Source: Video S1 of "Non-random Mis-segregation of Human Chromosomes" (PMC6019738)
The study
The authors ask whether all human chromosomes are equally likely to be mis-segregated when cell division is disturbed. They treat non-transformed human cells with drugs such as nocodazole, which depolymerises microtubules and holds cells in mitosis, wash the drug out, and measure the copy number of individual chromosomes in single cells 12 hr later.

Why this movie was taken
It is a control for that washout procedure. hTERT-RPE1 cells stably expressing H2B-RFP (a histone, so it marks chromatin; shown in greyscale) were filmed after release from 8 hr nocodazole. One field, one channel, no panels. Methods for this type of experiment give a 40x objective on a DeltaVision microscope, with images every 3 min for the first 4 hr, then every 15 min for another 8 hr, so the frame interval probably changes partway through. 20 µm z stacks of 10 images are described; how they were combined for display is not stated. No clock or scale bar is printed.

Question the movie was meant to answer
What becomes of the cells, in terms of mitosis, further division and survival, during the hours after nocodazole is removed?

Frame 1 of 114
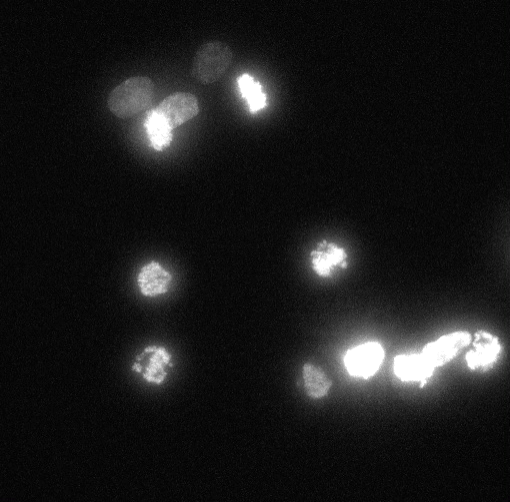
These RPE1 cells are being released from a mitotic block. Normally, kinetochores capture spindle microtubules, chromosomes align, and once every kinetochore is attached the spindle checkpoint goes quiet. APC/C then triggers destruction of cyclin B and securin, freeing separase to part the sister chromatids. Nocodazole removes the microtubules, so unattached kinetochores keep the checkpoint on and cells stall in prometaphase. After washout, microtubules regrow within minutes in other work, often before the spindle poles have fully separated. One kinetochore can then be attached to both poles (merotely), which the checkpoint does not always detect (PMC2878296), so chromosomes may lag. The movie asks whether these cells finish mitosis, divide again or die.

Most cells here still appear mitotic: H2B-RFP marks about nine compact chromatin masses, one of them weakly labelled and two in the lower cluster so saturated that their internal arrangement is hidden. Several are prometaphase-like, with chromosome arms projecting from clumps or rings around a clear centre. The two condensed masses in the upper group are bar-like or oblong, suggesting plates seen edge-on and so probably some spindle reassembly, though shape alone cannot prove it. Three smooth, dim oval nuclei in the upper group belong to interphase cells that had not entered mitosis or had slipped out of it. The bright elongated body touching the right saturated mass is smooth in outline and probably a fourth interphase nucleus. No anaphase is evident yet.

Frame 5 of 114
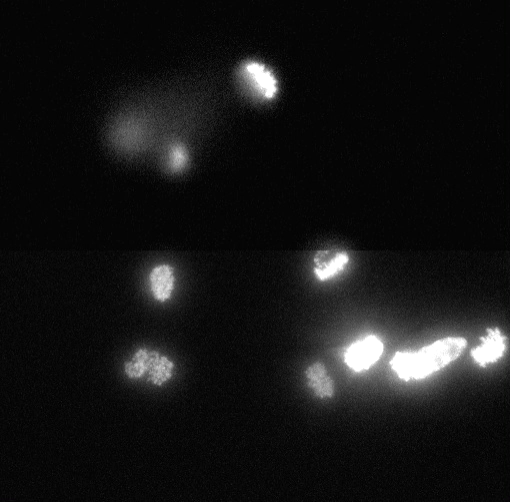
The released cells have rebuilt working spindles, and at least two have satisfied the checkpoint. In the upper group, the plate beside the interphase nuclei split into two parallel chromatid sets by the second time point, which then moved well apart. This confirms it was a metaphase plate and implies separase activation. A focus fault blurs the upper part of this one frame, so that group's present state can't be read.

Other cells are still congressing their chromosomes, at different rates. The central cell has gathered most into a bar, but several remain to one side, probably near one pole, where missing or incorrect attachments would sustain the checkpoint. The upper-left isolated cell formed a narrow plate that now looks broader, probably because it tilted. Its lower neighbour still had outlying chromosomes on both sides of its plate one frame ago and now shows two adjoining masses, probably early anaphase. It therefore seems to have left metaphase almost as soon as its last chromosomes were gathered, or before; lagging chromosomes cannot be judged yet.

The weakly labelled cell by the lower cluster keeps a knobbly, condensed outline and has not divided.

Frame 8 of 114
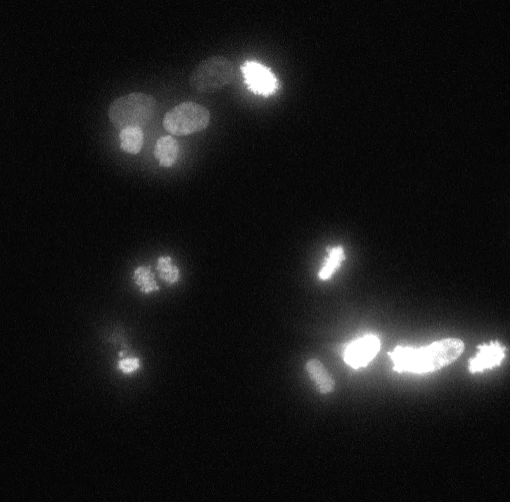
The released cells are passing the checkpoint one at a time, and one is making a segregation error. The lower isolated cell was indeed in anaphase: its two chromatid sets pulled apart while small pieces of chromatin stayed between them. Merotelic attachment is the probable cause, though acentric fragments would look similar. One daughter has since left focus, but a small piece still lies beside the other and could end up in a micronucleus.

The neighbour above it held its plate until the latest interval, then entered anaphase; its two sets have only just parted and lie too close together to judge laggards. The central cell gathered its outlying chromosomes into the plate over about 9 min, assuming 3 min frames, showing that polar chromosomes are still being captured and moved; it has not yet divided. The weakly labelled cell has tightened into a smooth bar, supporting its mitotic identity.

The upper group's two daughter masses are rounding up beside the interphase nuclei, consistent with telophase. The saturated cells remain rough-edged and undivided.

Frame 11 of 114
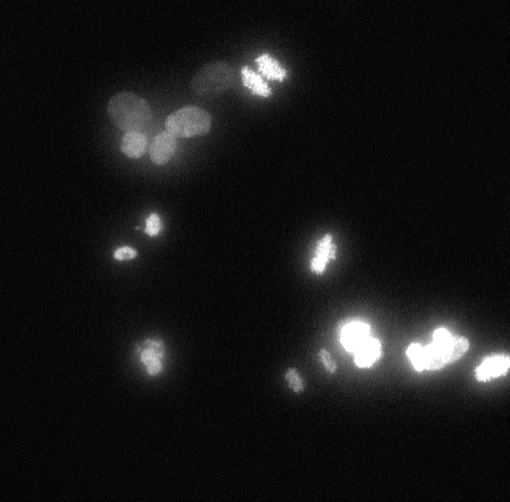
Anaphase is now spreading through the released cells, with four more parting their chromatids within about 9 min (assuming 3 min frames). The weakly labelled cell's plate broadened, then split into two sets that moved apart. Both saturated cells in the lower cluster and the upper bright cell have also divided their chromatin in two. Each split appears within a frame or two, consistent with abrupt separase activation once the checkpoint is satisfied. The lower cluster's elongated body is probably an interphase nucleus overlapped by one of these dividing cells.

The upper isolated cell is a second case of imperfect segregation: as its sets separated, a small piece of chromatin stayed between them and now lies beside one daughter, a lagging chromatid or acentric fragment. Its lower neighbour's daughter masses now overlap, perhaps by movement in depth; failed cytokinesis can't be excluded without a membrane marker.

The central cell still holds its plate. The earlier telophase daughters have become smoother and rounder, consistent with chromatin decondensing as nuclei re-form.

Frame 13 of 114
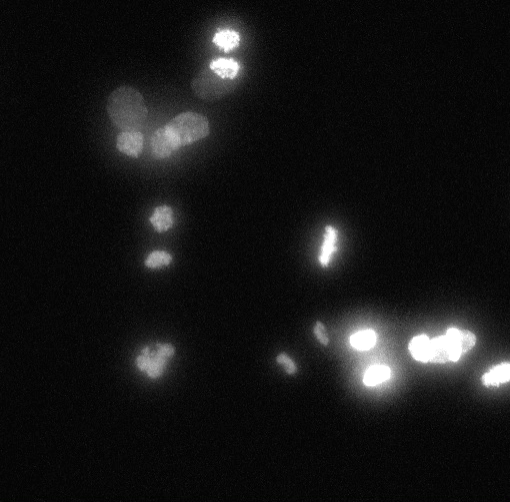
The cells that have passed the checkpoint are moving from chromatid separation into spindle elongation and mitotic exit. In the left saturated cell of the lower cluster, the sets stayed in contact until the last interval, then moved well apart, although part of that jump may be the division axis tilting into view. The weakly labelled cell and the upper bright cell also widened their gaps more modestly, consistent with anaphase B, when sliding midzone microtubules and cortical pulling separate the poles.

The upper isolated cell's daughters are larger and dimmer, probably decondensing. The small piece is no longer distinct beside its daughter, so it may have merged with the main mass or be hidden by it. Its lower neighbour's chromatin has spread into one lobed mass, keeping failed cytokinesis or overlapping daughters possible.

The central cell's plate is narrower and smoother, from tighter alignment or a more edge-on view, but has not split. The bright cell at the field edge also keeps a rough, condensed bar with no visible split.

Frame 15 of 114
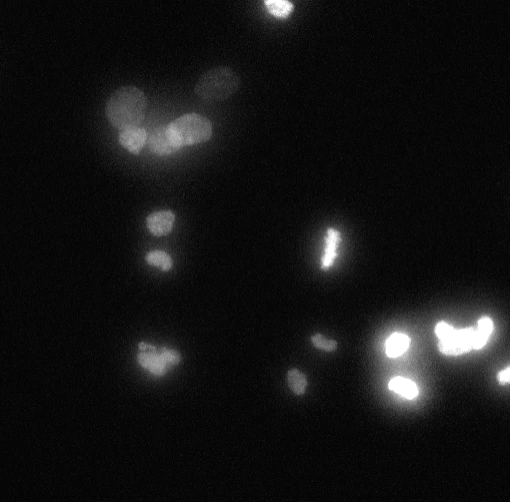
Most of the divided cells are now in telophase: poleward movement has nearly stopped and chromatin is beginning to relax. The weakly labelled cell's daughter masses swung around each other with little change in their spacing, and the upper isolated cell's daughters grew larger and smoother at a steady distance, consistent with chromatin decondensing.

The upper bright cell turned and shifted to the field edge within one interval, while the interphase nucleus it had overlapped stayed put. This rules out stage drift and suggests a rounded, weakly attached cell; its two sets were already well parted before it reached the edge.

In the lower cluster, two bright chromatin lobes now flank a dimmer, smooth oval, strengthening the reading of a dividing cell over an interphase nucleus. The lower isolated cell still has one lobed mass, now with small chromatin pieces along its margin, possible micronucleus precursors.

The central cell's plate only rocks without splitting, so its checkpoint is probably still unsatisfied. The bright edge cell is leaving view, so its state can't be read.

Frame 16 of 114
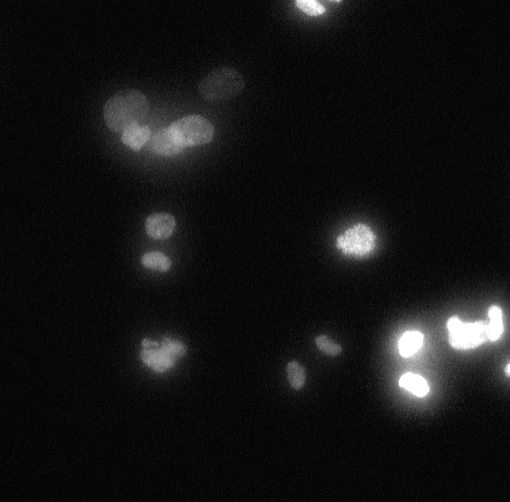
The central cell is still in mitosis, and its spindle has probably swung so that the metaphase plate is now seen face-on. The narrow bar became a broad, granular disc about as wide as the bar was long, and the same chromatin spread over more area would look dimmer, as it does. The grains are probably condensed chromosomes or their arms. Chromosome scattering through loss of cohesion, or two anaphase sets stacked in depth, could look similar, so anaphase can't be excluded until the plate turns again. The cell also moved sideways, as expected if it is rounded and loosely attached.

In the lower cluster, the right bright lobe has drawn away from the dimmer oval while the left one still overlaps it, favouring a separate daughter lying across an interphase nucleus. The left saturated cell's daughters shifted together at nearly constant spacing, so their segregation is essentially over. The upper isolated cell's daughters keep rounding, consistent with nuclear re-formation. The lower isolated cell remains lobed, with its marginal pieces persisting.

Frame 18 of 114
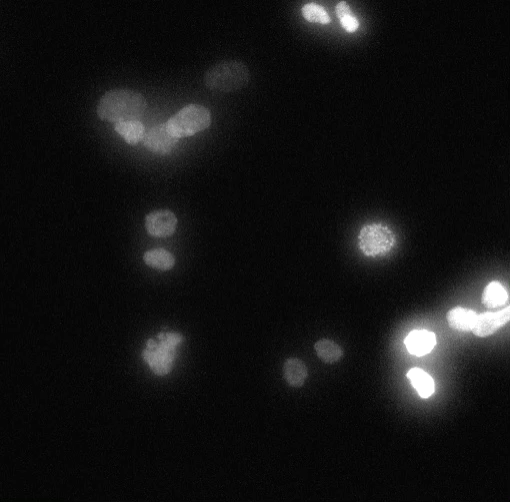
Nuclear re-formation now dominates as divided cells leave mitosis. The weakly labelled cell shows it best: its two short bars swell into dim, smooth ovals within about 6 min (assuming 3 min frames). After mitotic exit, falling Cdk1 activity lets chromatin decondense and nuclear envelopes reassemble and import proteins. The upper isolated cell's upper daughter now has a darker interior patch, possibly a nucleolus re-forming or the hollow of a ring-shaped telophase nucleus.

The upper bright cell is back in view with two separate daughters, one with a constriction that suggests a lobed nucleus. In the lower cluster, the right lobe has rounded up apart from the elongated middle body, further supporting an interphase nucleus between two daughters.

The central cell's chromatin is now a rounder disc with discrete grains, favouring a face-on plate of condensed chromosomes, though stacked anaphase sets or scattering remain possible. The lower isolated cell keeps its lobed mass, with several small rounded bodies along one margin, which are probably becoming micronuclei or nuclear buds.

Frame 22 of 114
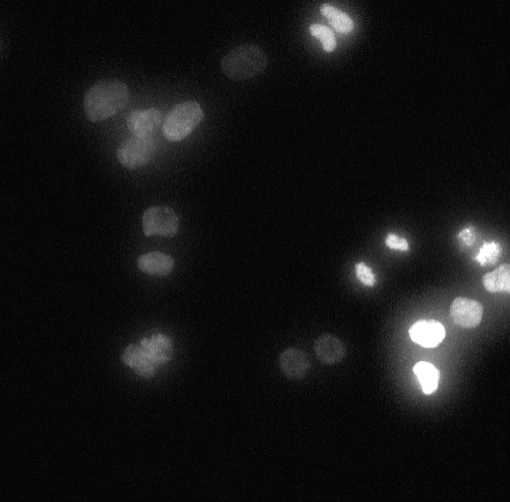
The central cell, whose plate had held longest among the clearly followed cells, has satisfied its checkpoint and entered anaphase. Its granular disc lengthened, became two adjoining sets two frames after the previous note, then pulled well apart as each set tightened into a short bar. This orderly split argues against scattered chromosomes and favours a metaphase plate that was simply slow to align. No chromatin is visible between the sets, although small laggards could be missed. The division axis also swung, so the apparent separation speed is unreliable.

Two rough, still condensed masses have come into view at the field edge. They are probably the late edge cell in anaphase, though traffic there makes identity uncertain.

Nuclear re-formation continues elsewhere: the weakly labelled daughters and the lower cluster's left daughter are larger, rounder and dimmer, while the upper bright cell's daughters have become kidney-shaped. The lower isolated cell remains a multilobed mass that is starting to lengthen, so one faulty nucleus and two daughters overlapping in depth still cannot be told apart.

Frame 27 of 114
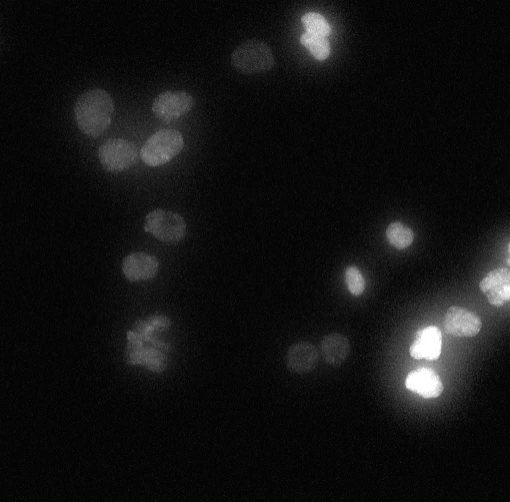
The last clearly followed cells are completing mitosis, so by about 80 min of filming (assuming 3 min frames) no undivided metaphase plate remains in view. The central cell's chromatid sets have swollen into smooth ovals within about 15 min, consistent with telophase decondensation and nuclear re-formation. The edge cell did enter anaphase: one frame after the previous note it showed two well-parted, still condensed sets, one trailing a thin projection that may be a stretched chromosome arm, before it left view.

In the upper group, a brighter interphase nucleus slid between the two presumed daughters, which are now farther apart and smooth. Such independent movement suggests that the cells are respreading and crawling.

The lower isolated cell's mass has lengthened and opened along dark clefts into curved, ragged, dimmer pieces. The simplest reading is two misshapen daughters, one lying over the other and turning apart, though nuclear envelopes forming around scattered chromosome groups would look similar. The chromatin shows no dense, rounded apoptotic bodies.

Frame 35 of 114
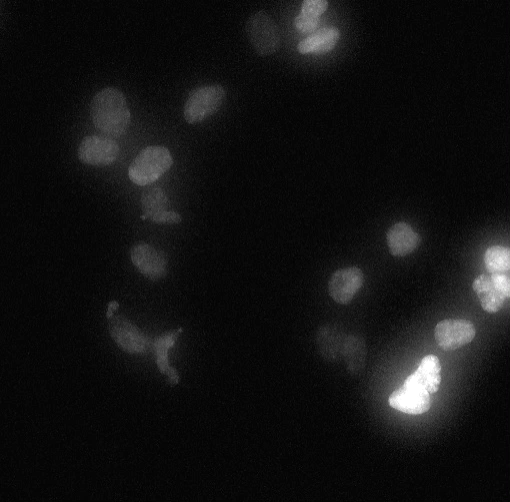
The released cells are now settling into G1-like interphase, and the lower isolated cell's chromatin has sorted into two badly shaped nuclei. Over about 24 min (assuming 3 min frames), its ragged mass opened into an oval with a small terminal bleb and a thin, bent strip with pointed ends. This strongly favours overlapping daughters over one scattered nucleus, although completed cytokinesis remains unproven. Stretched chromatin or uneven envelope assembly probably shaped the strip.

The upper isolated cell's upper daughter also became abnormal: its dark patch opened into a notch, leaving a rounded lobe, a narrow strip and a small peripheral body. That body may be a micronucleus, possibly formed from the earlier stray chromatin, which had come to lie beside this same daughter.

The central cell's daughters enlarged and dimmed smoothly, consistent with decondensation. The left saturated cell's daughters came back into contact, as respreading daughters often do, though binucleation could look similar. No followed cell shows apoptotic fragmentation or renewed mitosis.

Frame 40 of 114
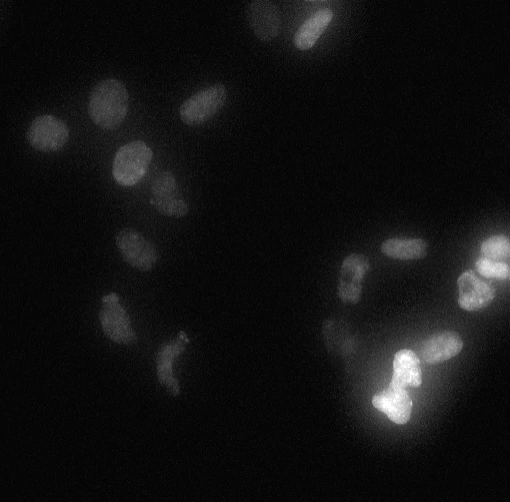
The daughter cells are probably respreading and starting to crawl, and their nuclei are moving and changing shape as they do. One smooth nucleus in the upper group travelled more than its own length at a steady pace in about 15 min (assuming 3 min frames), while its neighbours moved much less. The central cell's daughters lengthened along different axes, one into a slim rod, the other with two dark interior patches. Cytoskeletal pulling on still-soft nuclei could stretch them, though tilting could also narrow the rod; the patches are probably nucleoli or folds.

The lower isolated cell's two nuclei came apart, supporting separate daughters. One bleb drew in against its nucleus, and the strip broadened but kept small bodies at its tip. The upper isolated cell's notched nucleus partly filled in, consistent with continued decondensation, while its small peripheral body persists.

The left saturated cell's nuclei now overlap less, joined at a narrow waist, so binucleation stays possible. No new mitosis or apoptotic fragmentation appears.

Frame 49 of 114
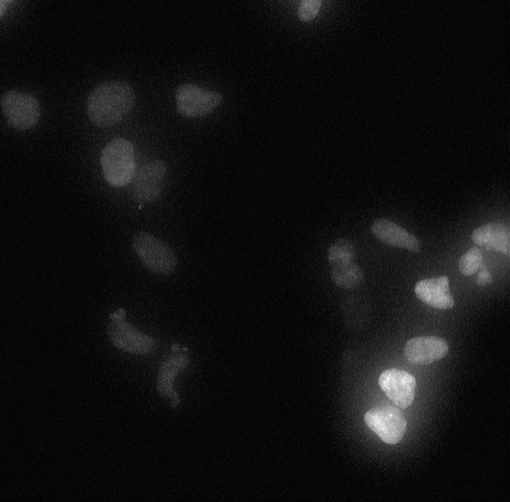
The released cells are spreading through early interphase, with nuclear defects becoming clearer about 2.4 hr into filming (assuming 3 min frames). Near the field edge, one bright kidney-shaped nucleus narrowed, became lobed and now appears as a large lobe beside a smaller knobbly one. Cytoskeletal forces probably opened out a misshapen or multilobed nucleus; a thin connection could be too dim to see. Its neighbour closed its dark interior patch and moved away as a notched triangle, again suggesting a soft nucleus under tension.

The left saturated cell's nuclei parted within about 9 min and later drew close again, with no visible bridge. This makes a joined nucleus unlikely, but binucleation remains possible.

The central cell's patched daughter is now bilobed, while its sister remains slender. The upper isolated cell's small peripheral body persists apart from its nucleus, strengthening the micronucleus reading. The lower isolated cell's bleb protrudes again, so its earlier drawing-in was temporary or a viewing effect. No new mitosis or apoptotic fragmentation is evident.

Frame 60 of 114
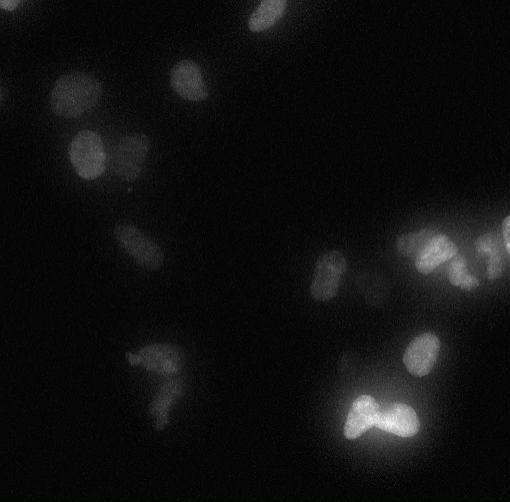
The released cells remain in interphase, and several distorted nuclei are regaining fuller shapes, probably as chromatin keeps decondensing, the envelope grows and cells respread. Over about 33 min (assuming 3 min frames), the central cell's bilobed daughter fills in its waist, and the notched triangular nucleus rounds up within about 18 min, then elongates while moving toward its neighbours. The lobe and knobbly piece near the field edge come back together as one irregular nucleus. They were therefore probably linked lobes rather than separate bodies, though overlap could look similar.

The left saturated cell's nuclei regain contact and turn together by roughly a quarter circle. This strengthens the case for a shared cytoplasm, but closely apposed sister cells could also do this. The lower isolated cell's nuclei touch again as well, so incomplete cytokinesis stays open there.

The upper isolated cell's small body travels with its nucleus, supporting a micronucleus in the same cell. No new mitosis or apoptotic fragmentation is visible.

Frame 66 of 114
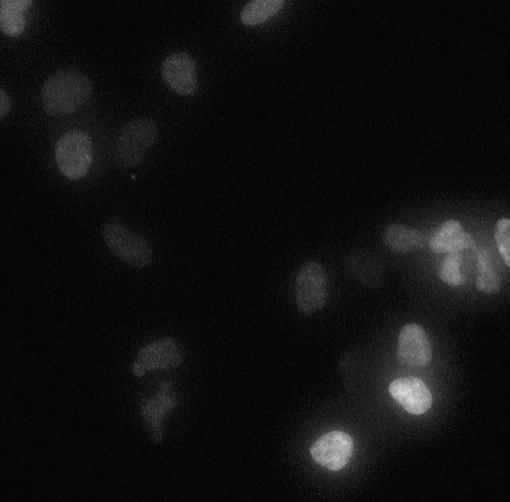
The left saturated cell's daughters are probably two separate cells that have now crawled apart, which weakens the binucleate reading. Their touching nuclei part within one frame, move away quickly over about 9 min (assuming 3 min frames), then slow and hold a gap wider than a nucleus, with no chromatin bridge visible. The departing nucleus is elongated along its path at first, then rounds up, while its sister is tapered toward it. This suggests that cytoskeletal pulling strained the nuclei and then eased. Opposed migration, perhaps with release of a cytoplasmic bridge, would fit, but without a membrane marker abscission can't be confirmed.

The lower isolated cell's nuclei have also drawn apart again. One keeps its bleb and the other becomes a ragged triangle with a pointed tail, so its shape defect persists about 3.2 hr into filming. The upper isolated cell's presumed micronucleus still accompanies its smoother nucleus. No new mitosis or apoptotic fragmentation is visible.

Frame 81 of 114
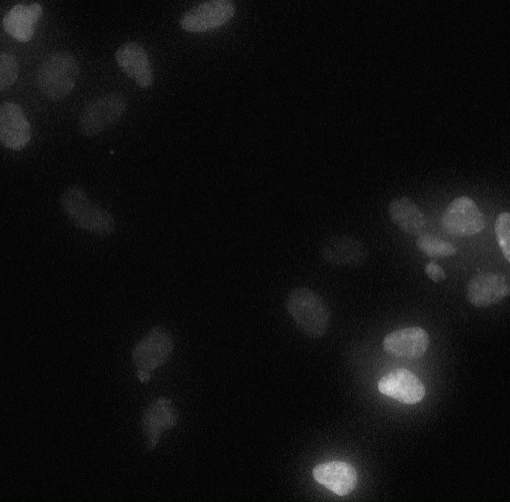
The released cells remain in interphase, and the lobed nucleus near the field edge has drawn its knob away from its main body. Its irregular column had been lying against the neighbouring nucleus, the one that was earlier notched. Within about 9 min (assuming 3 min frames) it pulled free as a small flattened nucleus and a separate knob with a dark gap between them, and both persist. The gap makes the knob a possible micronucleus, although a lobe on a thread too thin to see remains possible. The larger nucleus it left behind is rounded and clearly distinct. A slender nucleus on the other side broadens into an oval, consistent with respreading.

The left saturated cell's daughters keep drifting apart, further weakening binucleation. In the lower isolated cell, the triangular nucleus fills out but keeps its tail, and its sister's bleb now hangs by a narrow neck. The upper isolated cell's presumed micronucleus still travels with its nucleus.

About 4 hr into filming, no followed cell has re-entered mitosis or shown apoptotic fragmentation, so segregation errors have not caused prompt visible death here.

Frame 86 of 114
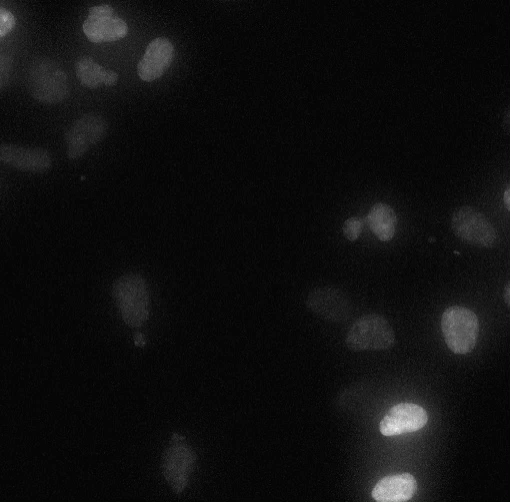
The released daughters are now well into interphase and migrating independently. Nuclei suddenly travel farther per frame, fitting the planned switch to 15 min intervals at about 4 hr, so this stretch probably covers some 75 min.

The lower isolated cell's two nuclei move steadily in opposite directions, more than doubling their spacing with no visible chromatin bridge, which makes separate daughter cells very likely. One keeps its bleb on a narrow neck; its sister's tail fills out into a spindle shape.

Near the field edge, the flattened nucleus and its knob slip past the slender nucleus and leave the large lobe behind. This supports a separate cell with a large micronucleus or a linked lobe. Both bodies round up, probably as nuclear tension eases.

The left saturated cell's presumed daughters approach each other again, so their separation was not one-way. No followed cell re-enters mitosis or shows apoptotic fragmentation, despite persistent nuclear defects.

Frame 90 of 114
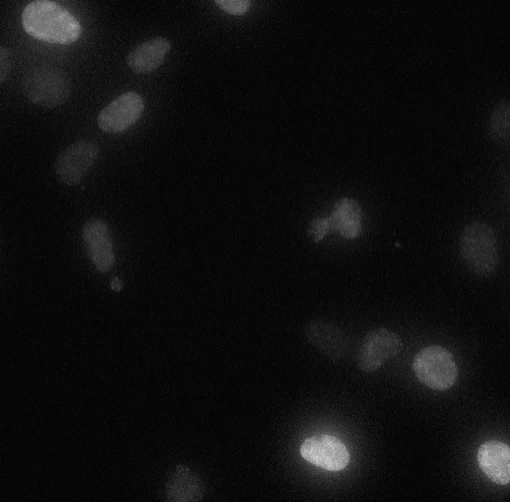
The released daughters keep crawling through interphase, and their separation into independent cells is now clearer. Over about an hour (assuming 15 min frames), the bright pair, probably the left saturated cell's daughters, steadily more than doubles its spacing with no visible chromatin bridge. This makes binucleation very unlikely, although abscission itself is unmarked. One of them loses its notch as it moves, consistent with easing nuclear tension.

The knobbed nucleus that left the edge group now lies above the lower cluster, with its knob close against its side. The two keep their spacing and move together for the whole hour, so they very probably share one cell, as a nucleus with a large micronucleus or a linked lobe. In the upper group, a nucleus that is probably one of the earliest daughters narrows to a teardrop, then becomes a smooth oval while passing its neighbour, again suggesting a soft nucleus strained by crawling.

The lower isolated cell's bleb trails its elongated, migrating nucleus without a visible neck, so it may be a micronucleus or hang on a thread too dim to see.

No mitosis or apoptotic fragmentation is visible.

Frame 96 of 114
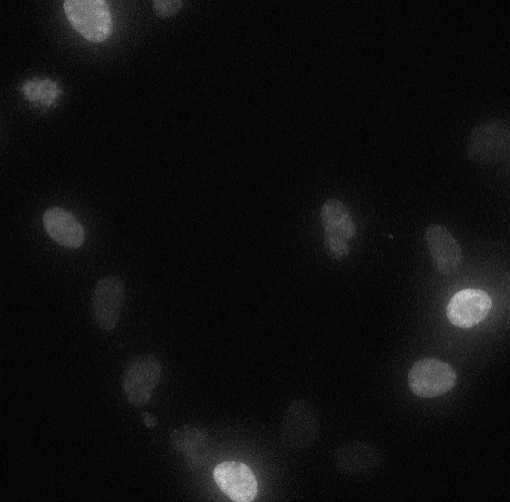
A cell that was in interphase has entered mitosis, the first clear new entry since the released cells divided. Its large, dim, smooth nucleus condensed within one interval into a compact, rough ring with a clear centre, typical of prometaphase, when the nuclear envelope has broken down and chromosomes surround the forming spindle. The ring then closed into a clump and now forms a short, ragged bar, suggesting congression toward a plate. It has shown condensed chromatin for about an hour (assuming 15 min frames) without visible anaphase, longer than is usual for unperturbed RPE1 cells, so some attachments may be delaying checkpoint silencing.

This nucleus can be followed back without a break to the largest dim interphase nucleus of the upper group, present since filming began and undivided until now. It is therefore not a daughter of a released mitotic cell but one that was in interphase at washout, probably in S or G2, and it reached mitosis nearly 7 hr later.

The bright pair moves farther apart, reinforcing separate daughters. The lower isolated cell's bleb contacts its nucleus, then separates while still travelling with it, so a micronucleus or a thin tether remains possible. The nucleus with the side lobe reshapes into a constricted column. No apoptotic fragmentation appears.

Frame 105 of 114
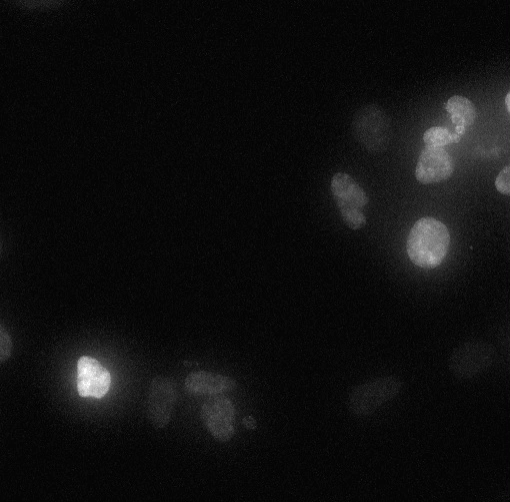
The late mitotic cell has had a slow mitosis and has probably now divided. Its ragged bar turns into a granular disc, as a metaphase plate would seen face-on, and stays condensed with no visible split. Including the last note's hour, it has spent over two hours in mitosis (assuming 15 min frames), suggesting persistent attachment problems. In the next interval the disc is gone, and two small bright chromatin masses lie side by side at the nearby field edge. One that stays partly in view then dims over about 45 min. This fits anaphase followed by decondensation in a rounded cell that shifted, but the edge cuts both masses, so their identity is probable rather than proven.

A grossly misshapen nucleus has crawled in from the field edge, its two lobes linked by a beaded strand of chromatin. This fits a stretched bridge or a chain of micronuclei left by faulty segregation, but its history is unseen. The smooth main lobes argue against apoptosis.

The lower isolated cell's bleb now lies on a different side of its nucleus but still travels with it, favouring a micronucleus, although nuclear rotation could explain this. The bright nucleus becomes notched while migrating, without mitotic condensation. No cell visibly fragments.

